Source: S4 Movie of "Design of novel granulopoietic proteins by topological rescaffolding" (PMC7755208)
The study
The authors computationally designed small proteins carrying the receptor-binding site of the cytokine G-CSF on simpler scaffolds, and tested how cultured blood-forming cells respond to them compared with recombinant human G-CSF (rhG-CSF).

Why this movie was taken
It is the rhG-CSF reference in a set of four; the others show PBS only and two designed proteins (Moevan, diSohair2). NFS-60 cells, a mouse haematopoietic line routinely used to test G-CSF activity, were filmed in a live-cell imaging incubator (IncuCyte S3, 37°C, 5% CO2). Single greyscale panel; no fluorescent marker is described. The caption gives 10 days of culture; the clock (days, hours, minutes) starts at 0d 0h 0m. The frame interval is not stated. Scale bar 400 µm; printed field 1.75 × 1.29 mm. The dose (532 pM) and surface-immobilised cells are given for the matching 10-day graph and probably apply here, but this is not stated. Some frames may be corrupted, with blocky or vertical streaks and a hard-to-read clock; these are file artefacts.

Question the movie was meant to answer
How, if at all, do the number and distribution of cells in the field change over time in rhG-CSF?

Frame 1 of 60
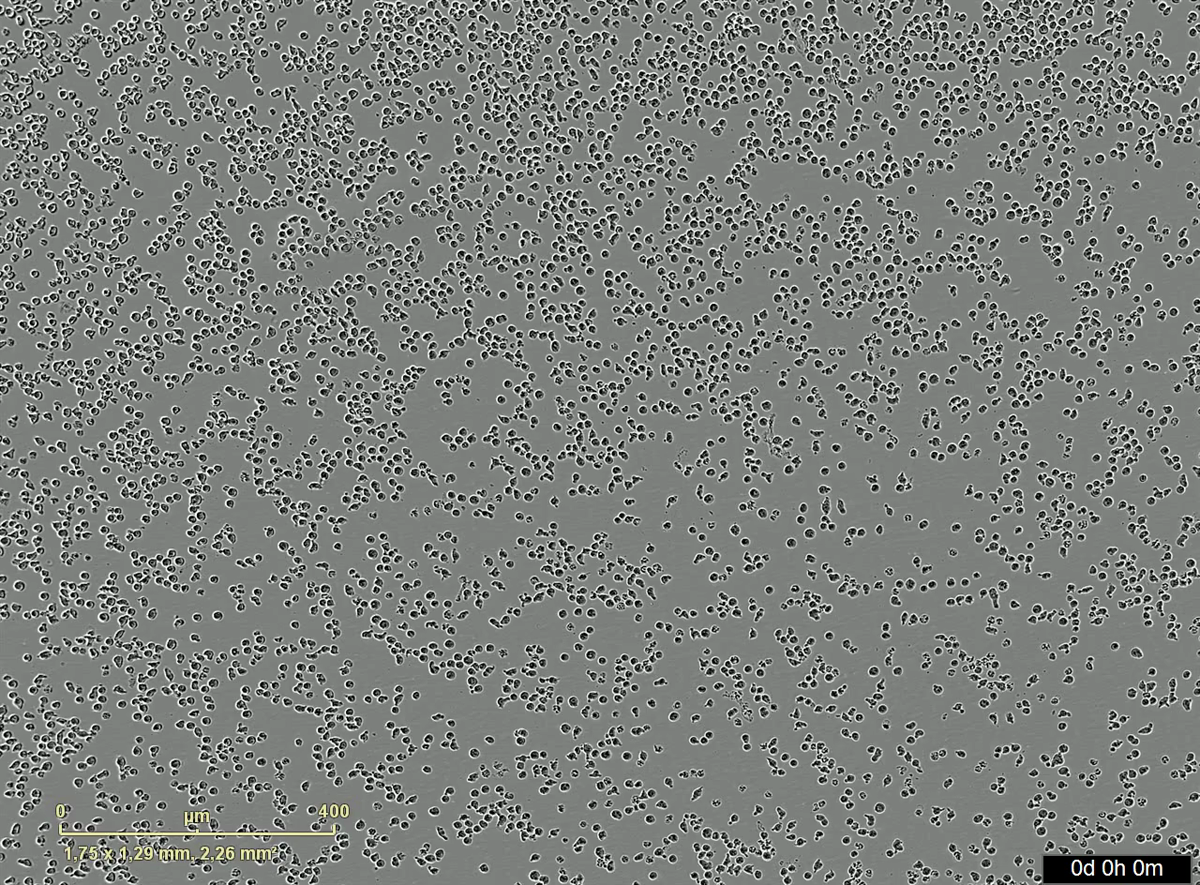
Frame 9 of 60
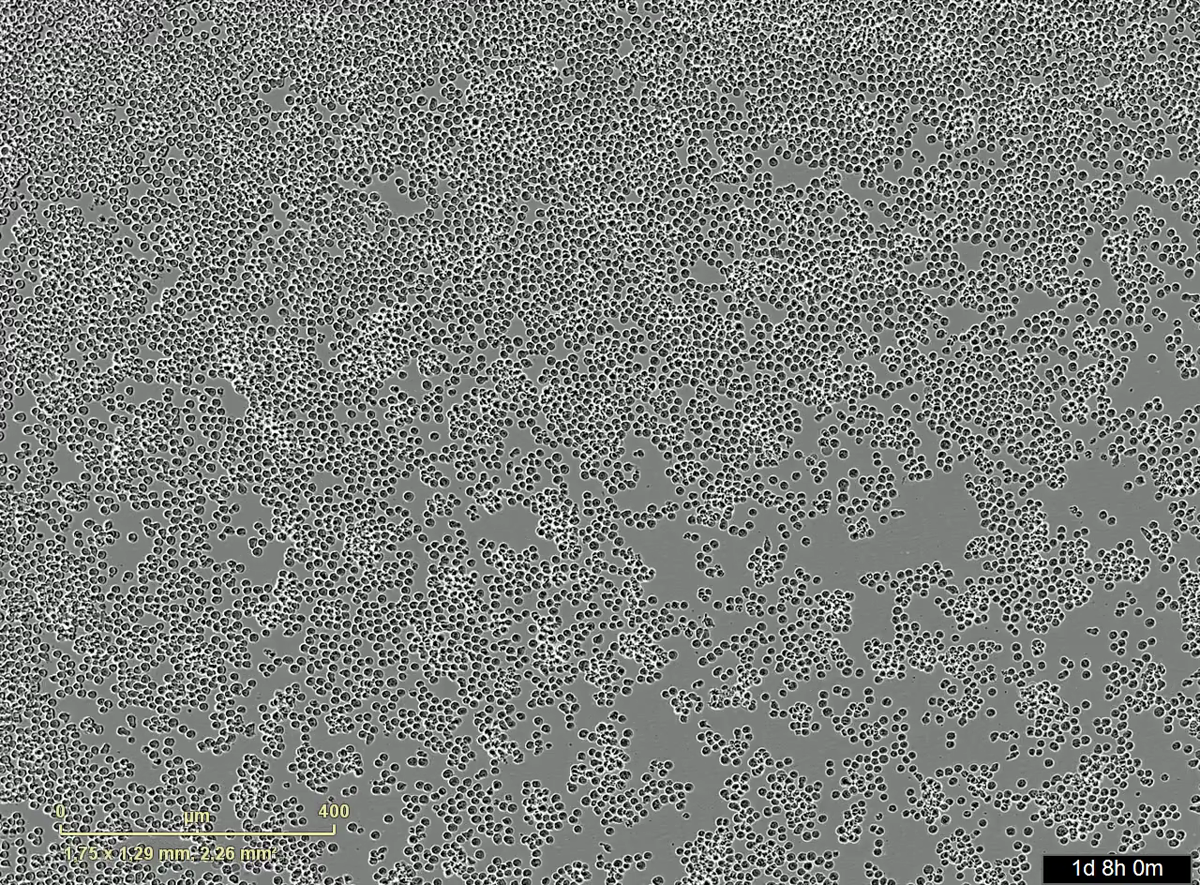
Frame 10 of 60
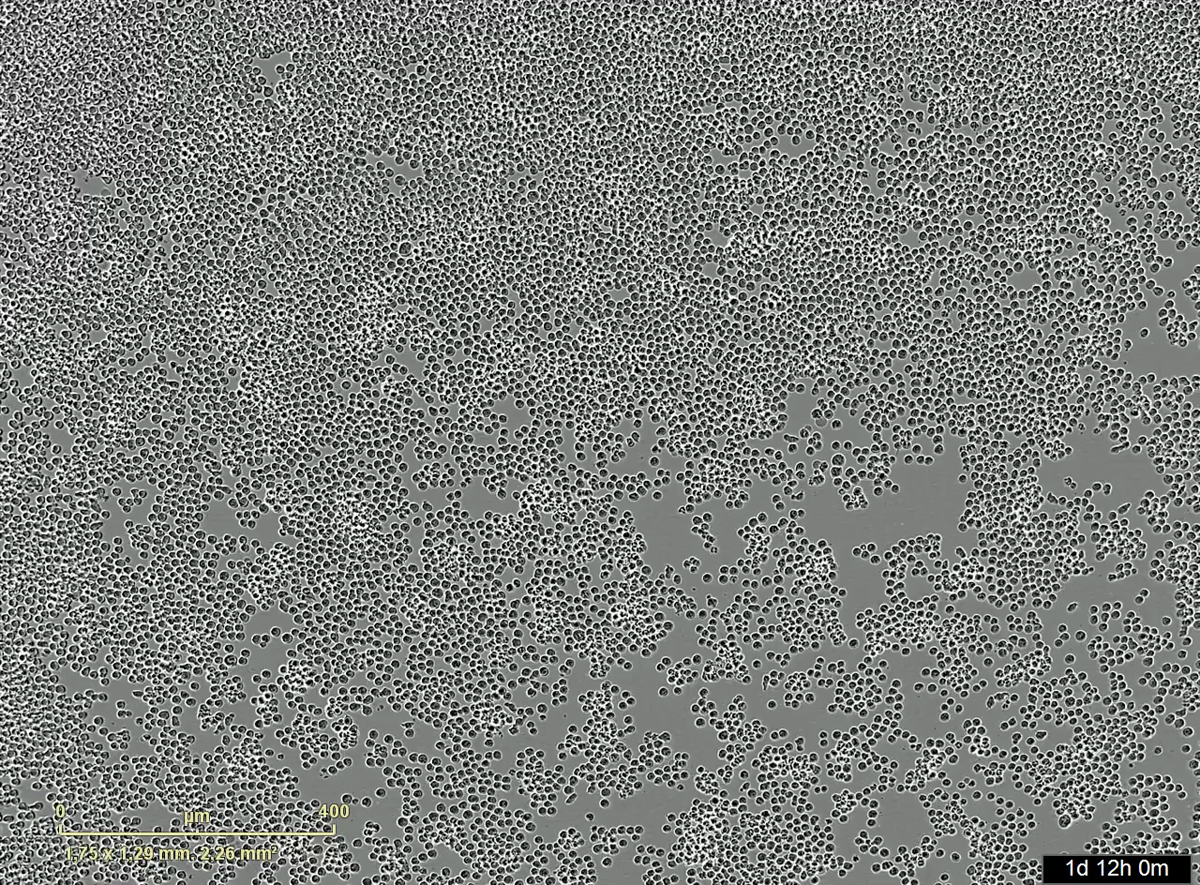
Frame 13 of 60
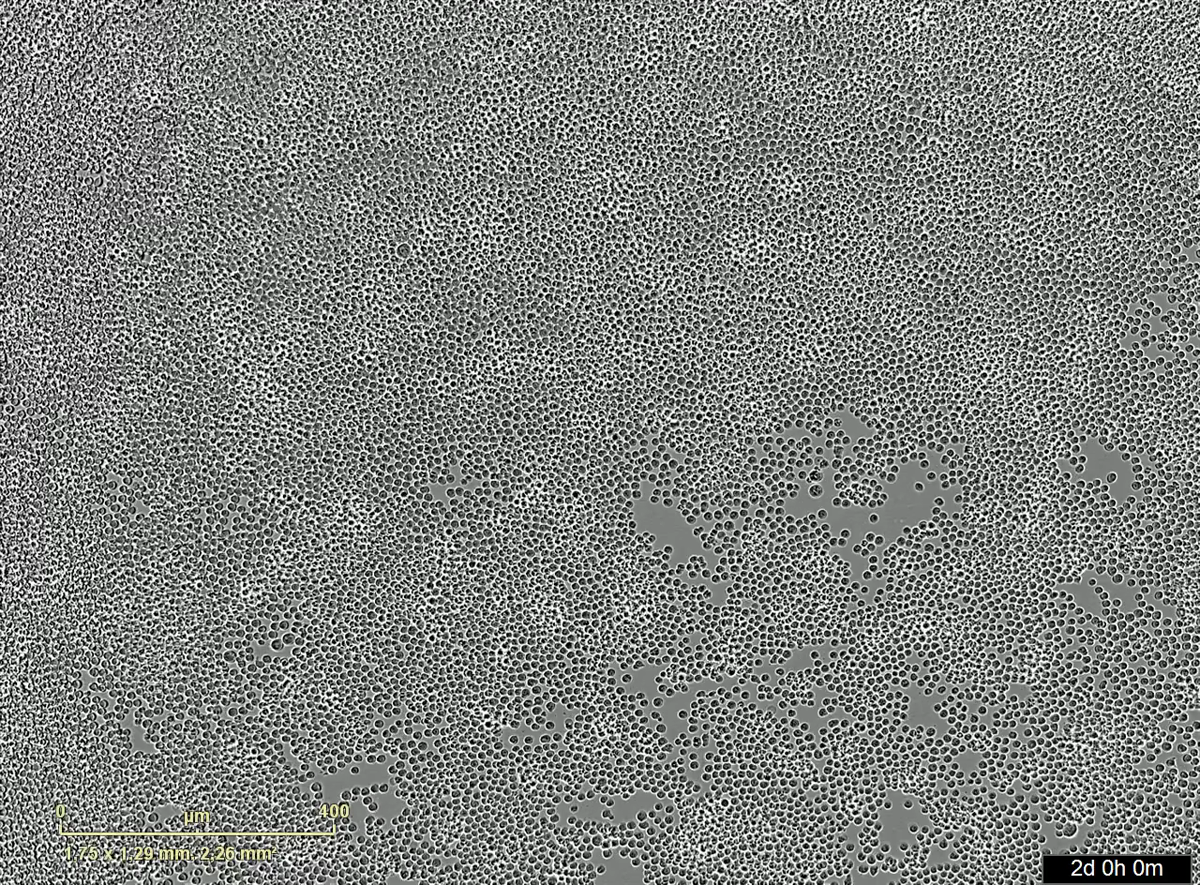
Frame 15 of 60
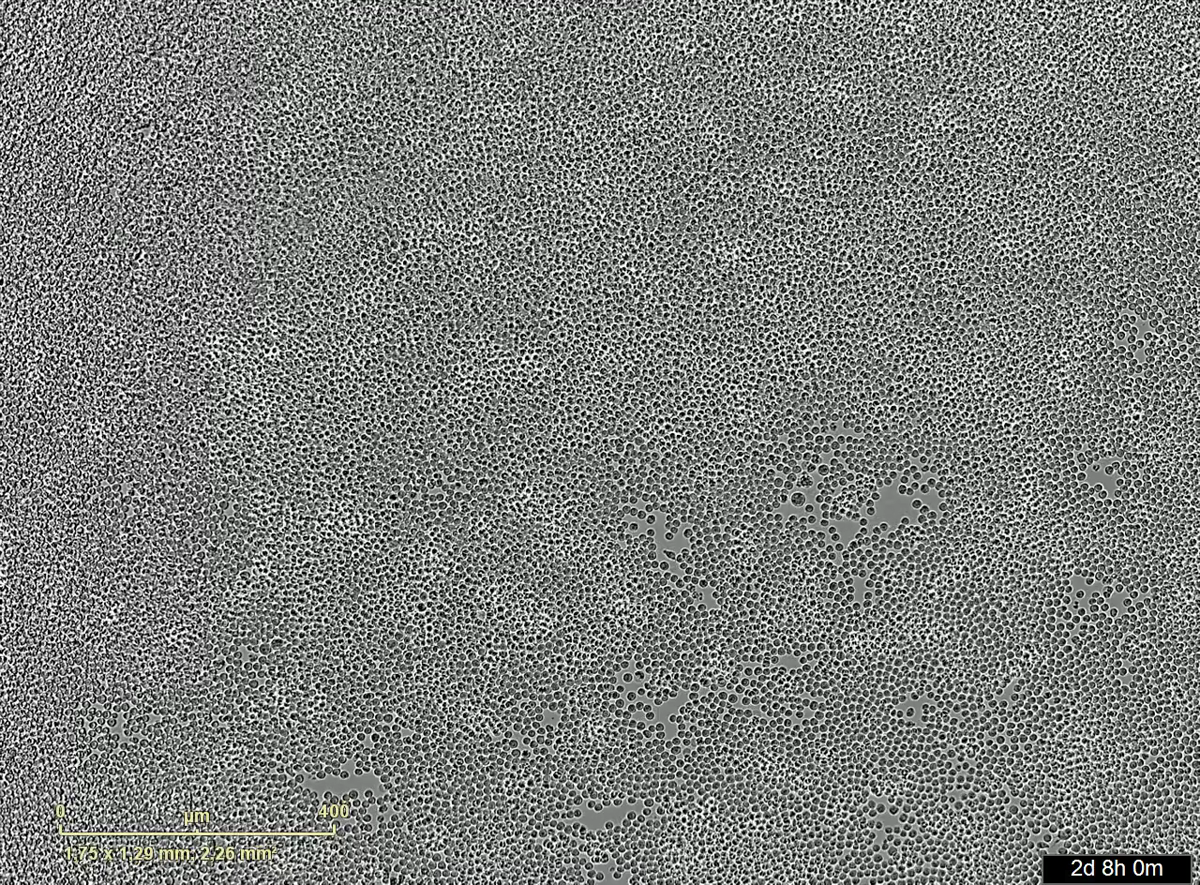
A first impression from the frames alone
Overlapping clusters form before division and beside open ground, and one seems to keep its place into the confluent sheet. Frames: at 12 h, with number still flat, cells already form a compact bright group with open surface around it. A bright patch stays at roughly the same place at 16, 24, 32, 36, 44, 48, 52 and 56 h while the sheet closes round it. Inference: this group cannot have stacked for lack of space, which weakens the notes' reading that bright patches in the sheet are mainly daughters displaced upward by crowding. At least some may be early aggregates that persist as seeds. Possible causes are cytokine-stimulated homotypic adhesion (integrins are a candidate, not shown here), a patch of stickier coating or denser immobilised ligand, or passive collection. Continuity is judged by position on contact sheets, not by tracking cells.

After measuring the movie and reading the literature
Blood-forming cells bunch up before they multiply
In one film of blood-forming cells in the growth factor G-CSF, cells draw together into tight clumps beside open space by about 12 hours, before their number has clearly risen, but only 8 of 39 such spots are among the brightest places 36 hours later, so most clumps cannot be shown to seed the later crowded areas.

What cannot be settled comes first. Frames are 4 h apart, so no cell can be followed; without depth data, stacking is inferred; beyond 48 h the frames could not be aligned. Most early clumps, 31 of 39, are not at a top-decile bright spot by 48 h.

The early clumps themselves are real. In rhG-CSF, scattered and often elongated cells gather by 12 h into a tight bright group beside bare surface; a neighbour joins by 16 h. Detected number has risen 5% and coverage not at all. Spots whose halo exceeds what cell number predicts go from 3 at 0 h to 39 at 12 h and 49 at 16 h; only 1 of the 39 gained over 20% in detected cells nearby since 8 h. So nearby cells drew together rather than divided, allowing that detectors undercount overlaps. The criterion is imperfect: an unclumped PBS frame gives 12 hits, and simple neighbour counts barely beat their null. At 12-16 h these groups did not need a full surface to form, as the first reader argued.

Keeping place is weaker. The stage moves up to 37 px between visits, so I aligned frames on faint substrate marks, checked on debris. The main clump stays from 12 to 16 h, then slides about 30 um; brightness near its spot dips to the 59th percentile at 40 h. Bright places at 12 h predict those at 48 h above chance (r 0.31), but coverage does equally well (partial 0.11). Against spots matched for coverage, 8 of 39 clumps beat a rate of 0.06 at 48 h; with a wider search it is 5 of 39 against 0.05, and 2 of 39, no excess, at 36 h. Some early clumps may mark later bright places; seeding is not shown.

diSohair2 shows fewer early clusters (4 at 12 h, 39 at 24 h); Moevan none until 24 h; PBS none after its first frame. PBS cells dim and stop moving, and cell density falls in much the same order, so a direct cytokine effect on adhesion is untested. Cells also gather round fixed debris.

The best account is motile collection with loose stickiness, then growth in place; the cause is inferred. The source paper plots confluence and viability only, and the passages searched do not mention clumping. Clustering of stimulated leukocytes is known; the nearest paper opened shows it in T cells with integrin blockade. What remains new is one instance: its timing in G-CSF-treated NFS-60 cells.

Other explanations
1. Cytokine-induced integrin adhesion beyond keeping cells alive and motile: about 12%, untested. For: 39 clusters in rhG-CSF and 4 in diSohair2 at 12 h, 0 in Moevan and PBS. Against: cell density falls in much the same order (3184, 2191, 1503 and 287 detected; dim PBS cells are undercounted), PBS cells are dimmed and immobile, no blocking data.
2. Sticky coating or ligand patch: about 10%. For: places stay dense; cells gather round a fixed debris spindle. Against: A moves about 30 um over the substrate. Ligand immobilisation is not stated; the legend says the cells are surface-immobilised.
3. Clonal growth: under 10% for 12-16 h clusters (1 of 39 with a local rise over 20%; undercounting in stacks is a caveat). It probably dominates after 20 h.
4. Passive collection by flow or plate handling: about 15% as contributor; the PBS field rearranges between 0 and 4 h.
5. Focus or halo artefact: about 10%; nearby single cells are sharp, but PBS frame 1 shows that density alone yields some hits.

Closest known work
PMC6143661 (opened), the nearest: activated CD8 T cells form LFA-1/ICAM-1-dependent homotypic clusters, called there a hallmark of T-cell activation. Same: stimulated leukocytes clump. Differs: T cells, antigen, integrin blockade done. Left as new here: only the instance, i.e. timing before growth in G-CSF-treated NFS-60 cells.
PMC12628175 (opened): later G-CSFR agonists on NFS-60; CD34+ cells in IncuCyte on poly-l-lysine. Passages returned report proliferation and signalling, not clumping.
PMC3803108 (not available): cited for ICAM-1-dependent aggregates in T-cell activation; lead only.
PMC5584271 (abstract only): G-CSF lowers LFA-1 polarisation and adhesion in CD4 T cells, against a simple pro-adhesive effect.
PMC4965216 (abstract only): CD13 and neutrophil homotypic aggregation. PMC3003670 (abstract only): ALCAM clusters K562 cells.
None found on early clumping of NFS-60 in G-CSF.

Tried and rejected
Unregistered position matching (stage jumps). Raw bright density: dense unclumped frames come close (PBS frame 1 maximum 0.100 against 0.116 at 12 h), so cell number was regressed out; PBS frame 1 still gives 12 hits. Neighbour counts: barely above null here and blind inside stacks. First control set excluded bright neighbourhoods and was biased low, so controls were rebuilt on coverage at three scales; a 40 px search then weakened persistence. First persistence script returned nothing, rerun as a check. Not possible: single-cell tracking, stack height, frames beyond 13, adhesion blocking.

